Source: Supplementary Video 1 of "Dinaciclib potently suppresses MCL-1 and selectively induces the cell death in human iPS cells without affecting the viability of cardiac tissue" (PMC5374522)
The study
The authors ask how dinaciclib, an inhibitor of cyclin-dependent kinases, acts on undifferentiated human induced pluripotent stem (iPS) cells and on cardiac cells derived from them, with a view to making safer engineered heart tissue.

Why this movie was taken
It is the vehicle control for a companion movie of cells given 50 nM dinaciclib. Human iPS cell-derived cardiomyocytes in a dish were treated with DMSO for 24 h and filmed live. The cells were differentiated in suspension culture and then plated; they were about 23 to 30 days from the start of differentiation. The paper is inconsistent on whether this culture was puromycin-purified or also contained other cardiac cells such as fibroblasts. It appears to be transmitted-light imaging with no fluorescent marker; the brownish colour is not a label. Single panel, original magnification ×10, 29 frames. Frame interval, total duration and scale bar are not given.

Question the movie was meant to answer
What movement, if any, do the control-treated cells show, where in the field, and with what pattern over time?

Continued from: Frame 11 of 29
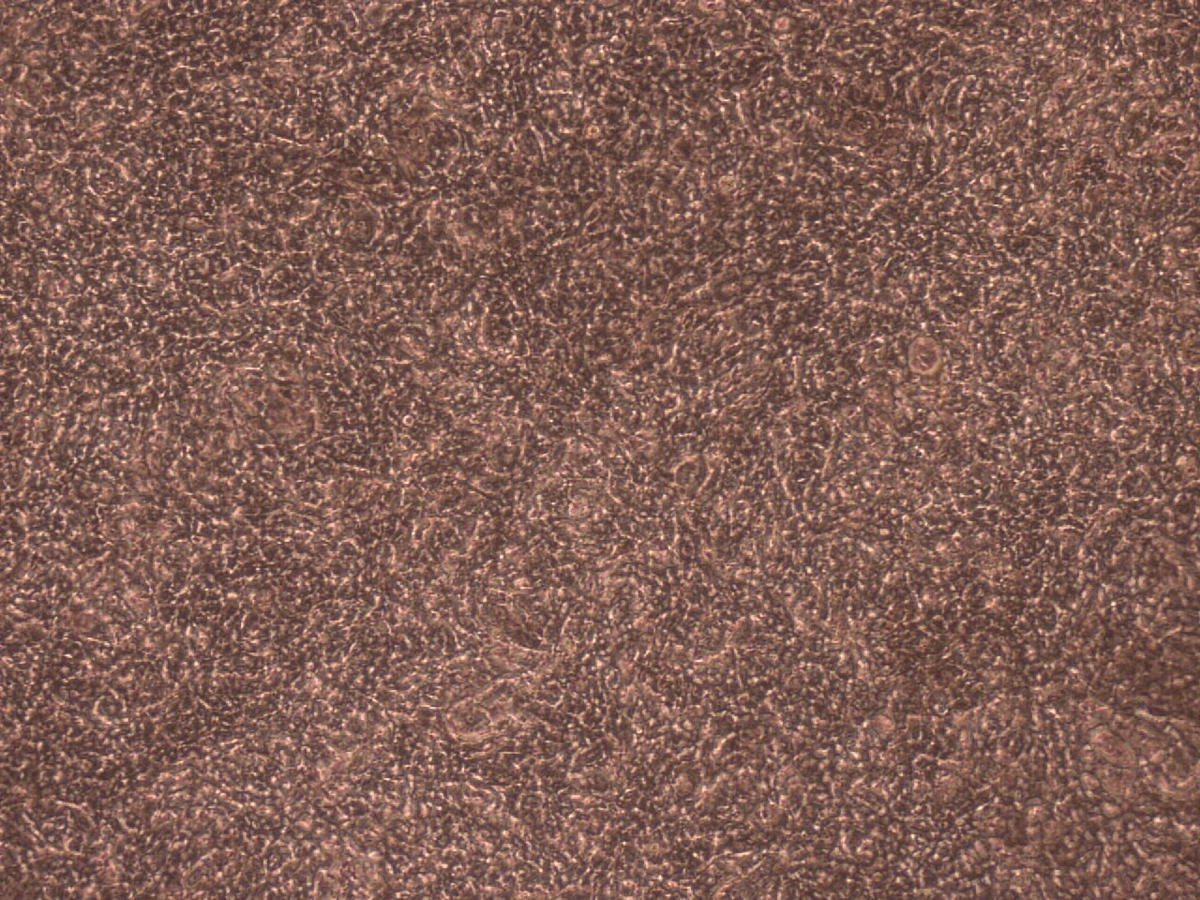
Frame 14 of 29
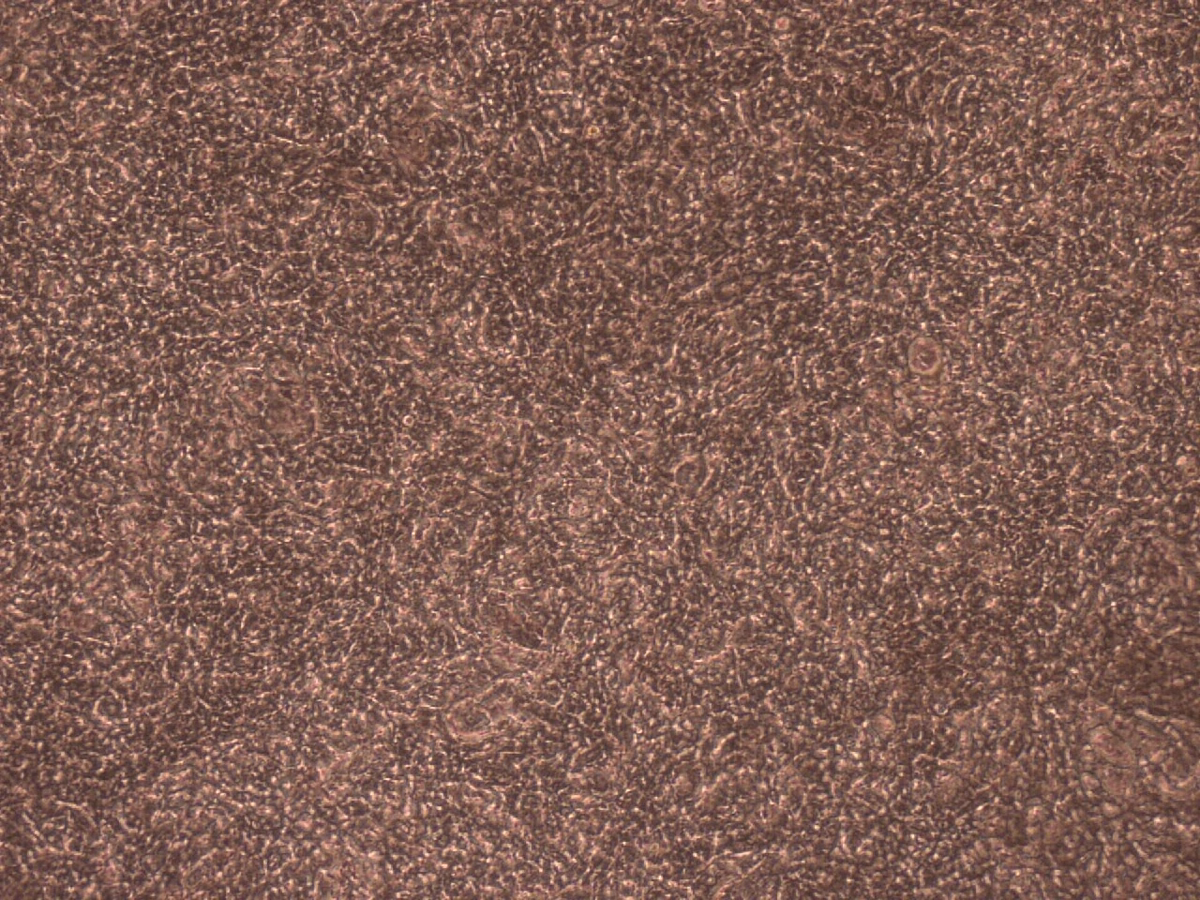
The cardiomyocytes remain mechanically quiet to the eye throughout this interval, most likely in early diastole. The large rounded body, the small ring-shaped body and the curved borders near the spindle-shaped patch keep their positions and spacing. A very small remainder of the contraction's displacement, a few percent of it, keeps fading along the same directions, so the sheet is still creeping toward full rest.

Such a slow tail would fit a few remaining cross-bridges letting go, or viscous give in the matrix and cytoskeleton after the active force has gone; transmitted light cannot separate them. Resting calcium and slow drift of the membrane potential toward the next threshold would leave little to see, so that part is inference.

The obvious movement occupied only about two or three frame steps, against at least six quiet steps before it and roughly four since. If the culture beats regularly, a second event need not have arrived yet, so its absence does not indicate arrhythmia or arrest under DMSO. Rhythm still rests on seeing a repeat.

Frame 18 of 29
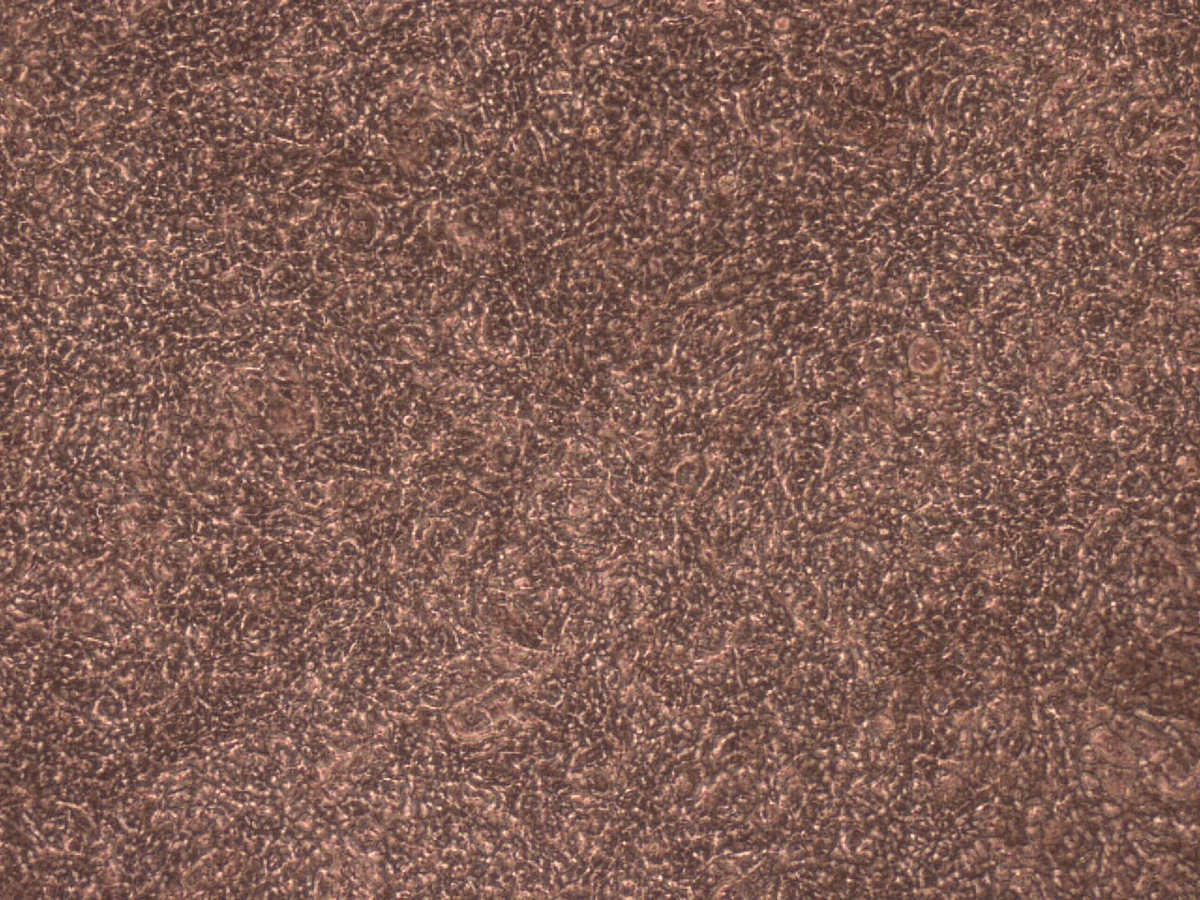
The cardiomyocytes stay mechanically quiet for another four steps, most likely in a prolonged diastole. The small ring-shaped body, the dark spindle-shaped patch with its curved border and the large rounded body keep their positions and spacing in every frame. The slight changes in granule contrast are not accompanied by any shared pull or recoil.

The sheet has now been still for about eight steps since frame 10, longer than the quiet stretch recorded before the movement. If that movement was one beat of a regular rhythm, the cycle must exceed roughly ten frame steps, so contraction and relaxation fill only a small part of it. Pacemaker-like cells are probably still drifting toward threshold, while their neighbours wait with low calcium for current through gap junctions, though none of this is visible here. An irregular rhythm or an isolated contraction fits equally well, and without the frame interval the pause cannot be called slow.

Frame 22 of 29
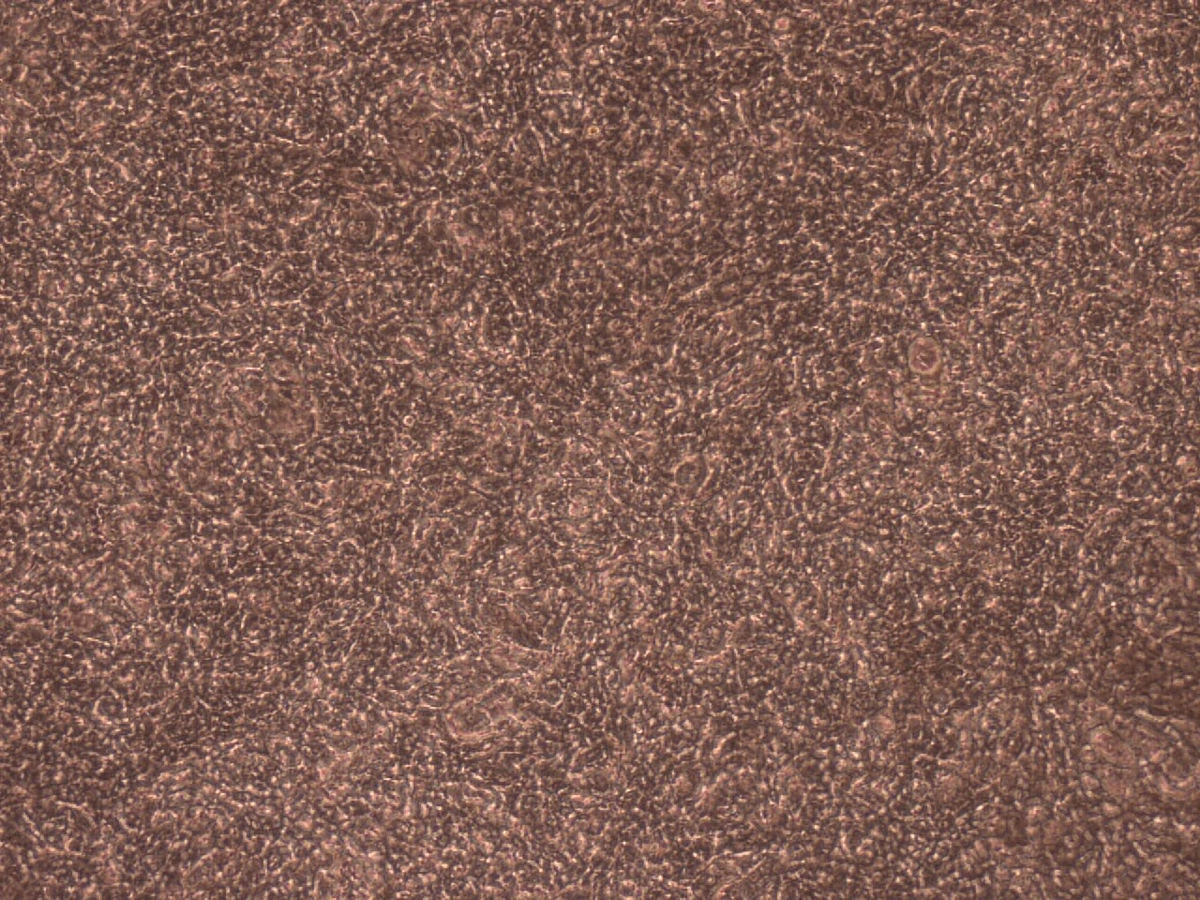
The cardiomyocyte sheet stays mechanically quiet throughout this interval, most likely in continued diastole. The large rounded body keeps its rim in every frame, and it, the small ring-shaped body and the spindle-shaped patch with its curved borders hold their positions. Fine granules vary no more than in the earlier quiet stretches, with no shared pull, no recoil and no widespread change in refraction that could mark even a weak or partial contraction.

The pause since the large recoil at frame 9 is now about thirteen steps, so if the contraction at frame 8 belongs to a regular rhythm, its cycle is longer than fourteen frame steps. Over this time calcium is probably near its resting level and the sarcomeres relaxed, while pacemaker-like cells drift toward threshold; none of this is visible here. The sheet rests in essentially the same shape as before the contraction, which favours elastic return after a reversible beat over lasting displacement. One event still cannot show rhythm.

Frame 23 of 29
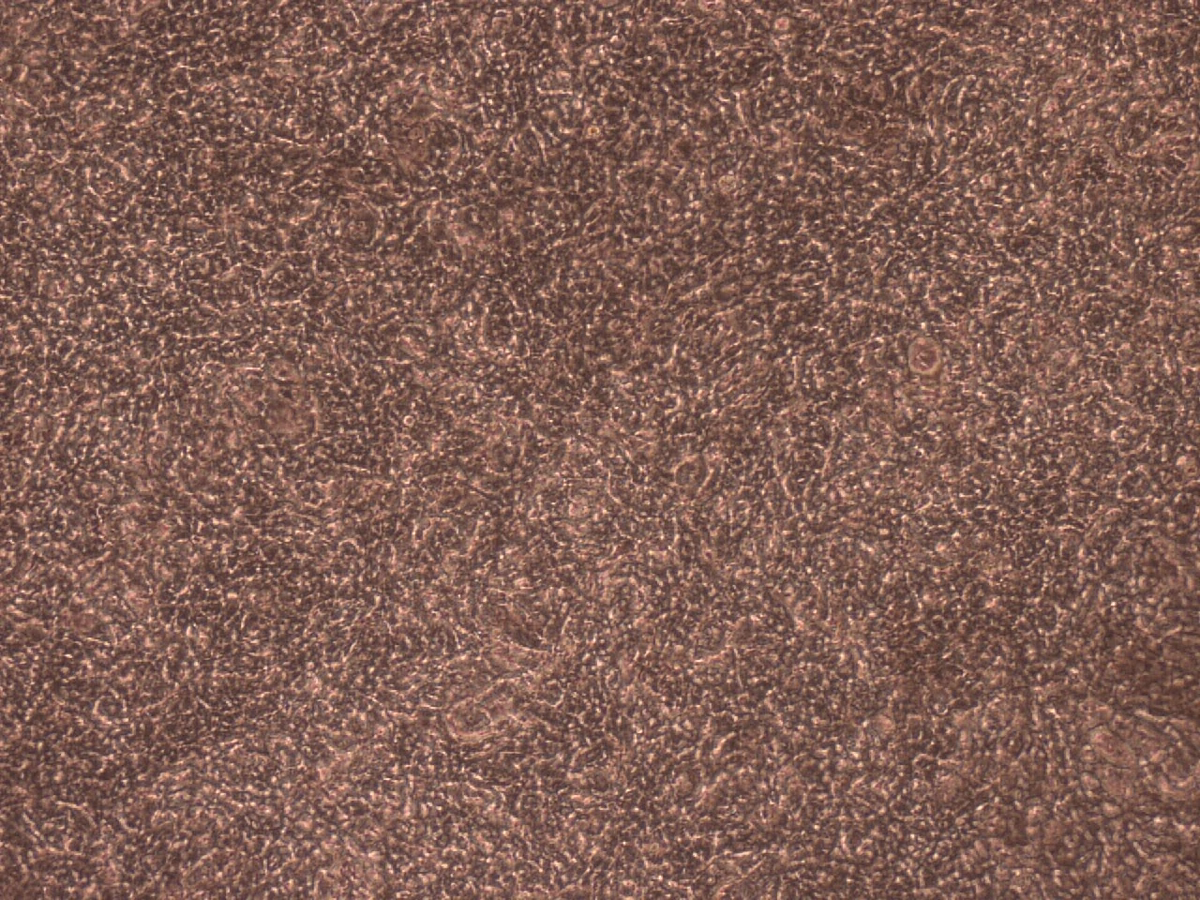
The cardiomyocytes are mechanically quiet across this step, most likely still in the long diastole that followed the beat at frame 8. The rounded body with its rim, the elongated borders beside it and the small rounded cells farther along the sheet keep their positions and spacing, and slight contrast differences in the granules stay within the usual flicker.

The sheet still holds nearly the resting shape it had before that beat, so the contraction left almost no lasting deformation and relaxation is essentially complete. Calcium is probably at its resting level with few cross-bridges bearing force. Fifteen steps have now passed since the contracted frame, which sets a lower limit on the cycle if beating is regular, but with the frame interval unknown the pause cannot be called slow, and a single event leaves rhythm open.

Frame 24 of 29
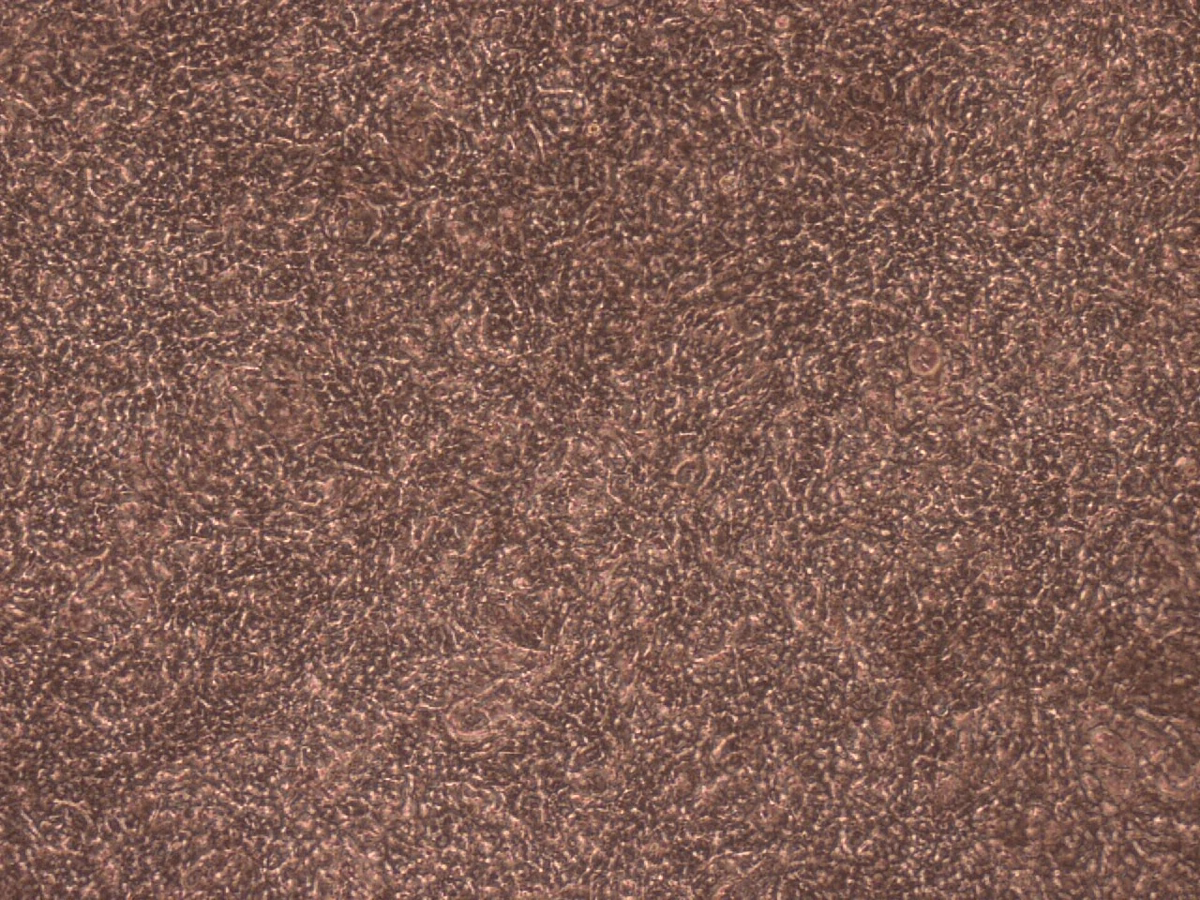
The cardiomyocytes have begun to contract again, and this frame probably catches the sheet part-way into the pull. Landmarks move in the same directions as at frame 8 but by only about a third as much: the small ring-shaped body shifts toward the pale mound-like patch, the large rounded body moves the other way, and the spindle-shaped patch with its curved border is drawn aside as well. The movement is patchy. It is strongest on the side of the sheet around the ring-shaped body and weak among the cells beyond the spindle-shaped patch. The rounded body's rim and the curved borders change only modestly.

A conducted action potential, raising calcium and engaging cross-bridges in many cells within one step, would explain this. The weaker region could be activated later, develop force more slowly or be held back by its neighbours, and one frame cannot decide. Repetition of the same uneven pattern argues strongly against a chance focus change. This comes sixteen steps after frame 8, with no event between, so the culture beats repeatedly under DMSO, although one interval cannot show regularity.

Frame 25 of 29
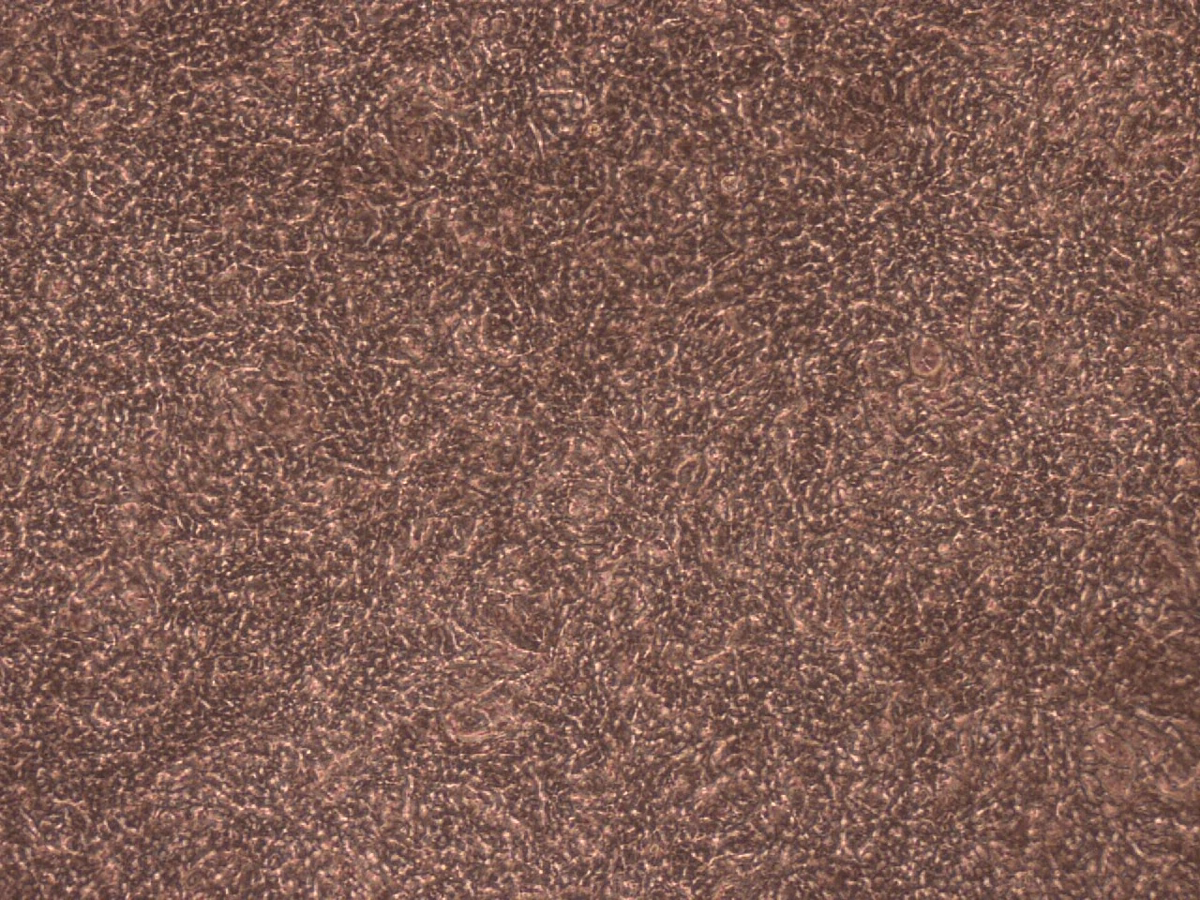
The contraction that began at frame 24 deepens here, and the sheet reaches the largest displacement seen in this event so far, so it is probably near peak shortening. The cells beyond the spindle-shaped patch, which had scarcely moved one step earlier, are now pulled along, and the spindle-shaped patch and its curved border shift clearly. The ring-shaped body is drawn farther toward the mound-like patch, while the large rounded body moves farther the opposite way and its rim fades. Some places on the ring-shaped body's side have hardly moved further, so different parts of the sheet reach their full pull at different times.

The displaced pattern closely matches frame 8, region by region, at about two-thirds of its size. The smaller size may only mean that the frame fell on a different moment of the beat. Calcium is probably high and many cross-bridges hold force. The stagger could reflect conduction from the earlier side, slower force development in the later one, or stiff neighbours delaying it. In other human iPS cell-derived cardiomyocyte sheets contraction starts at multiple sites while excitation crosses from one region [PMC7511828], so the order of movement need not trace the electrical path.

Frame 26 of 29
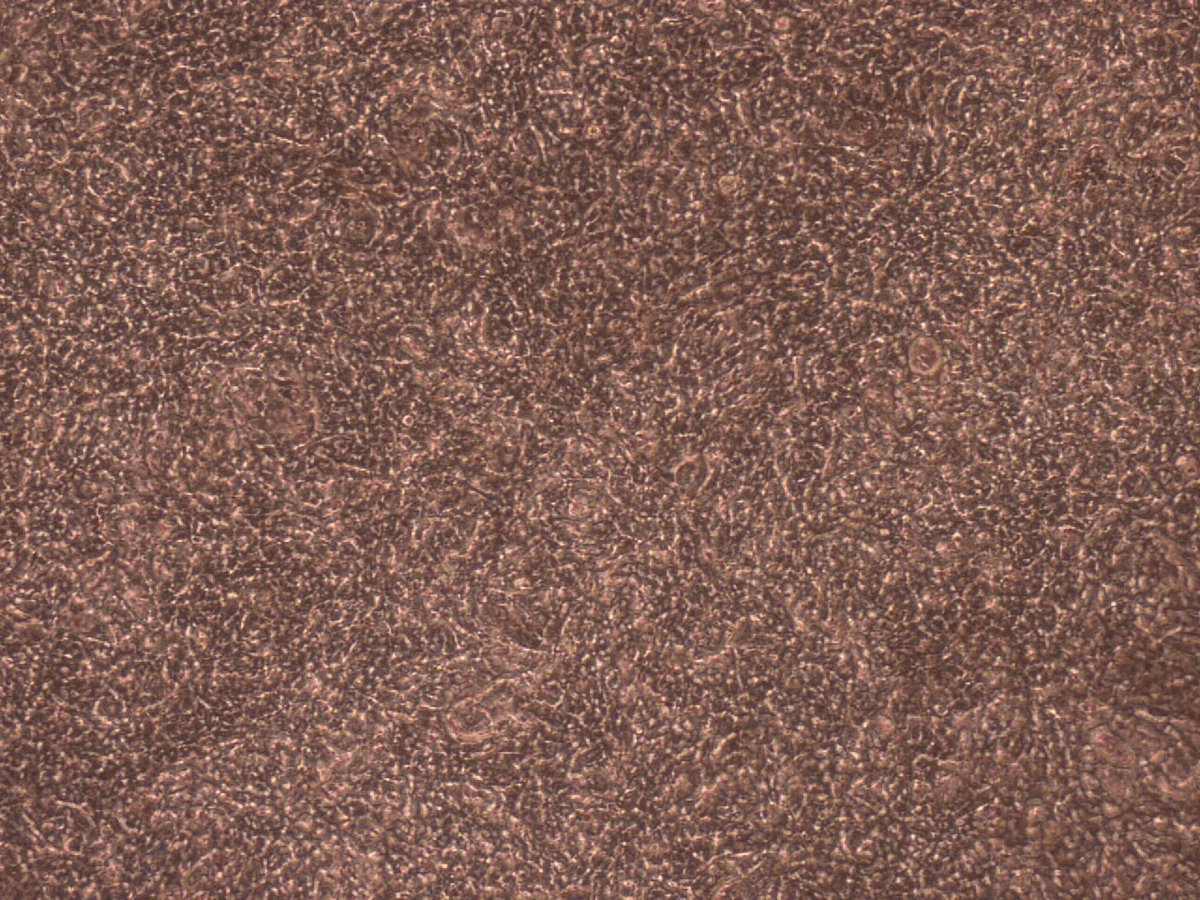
The cardiomyocytes relax through most of the contraction within this one step. The ring-shaped body moves back from the mound-like patch, the large rounded body returns and regains its rim, and the spindle-shaped patch recoils with its curved border. Every region retraces its own pull, leaving about a fifth of the displacement seen at frame 25. Fine borders across the sheet regain their resting pattern, as expected if thickened or tilted cells flatten again.

The side that moved late in the contraction has recovered to much the same degree as the side that moved early, so relaxation looks more even across the sheet than the onset did. Calcium is probably being pumped back into the sarcoplasmic reticulum and extruded, letting cross-bridges detach while stretched matrix and cell elasticity restore length. The sheet is now slightly nearer rest than it was at frame 9, one step after the first contraction was seen. The two events therefore share a fast recoil, which supports reversible beating under DMSO. A small residual displacement remains, so relaxation is not yet complete.

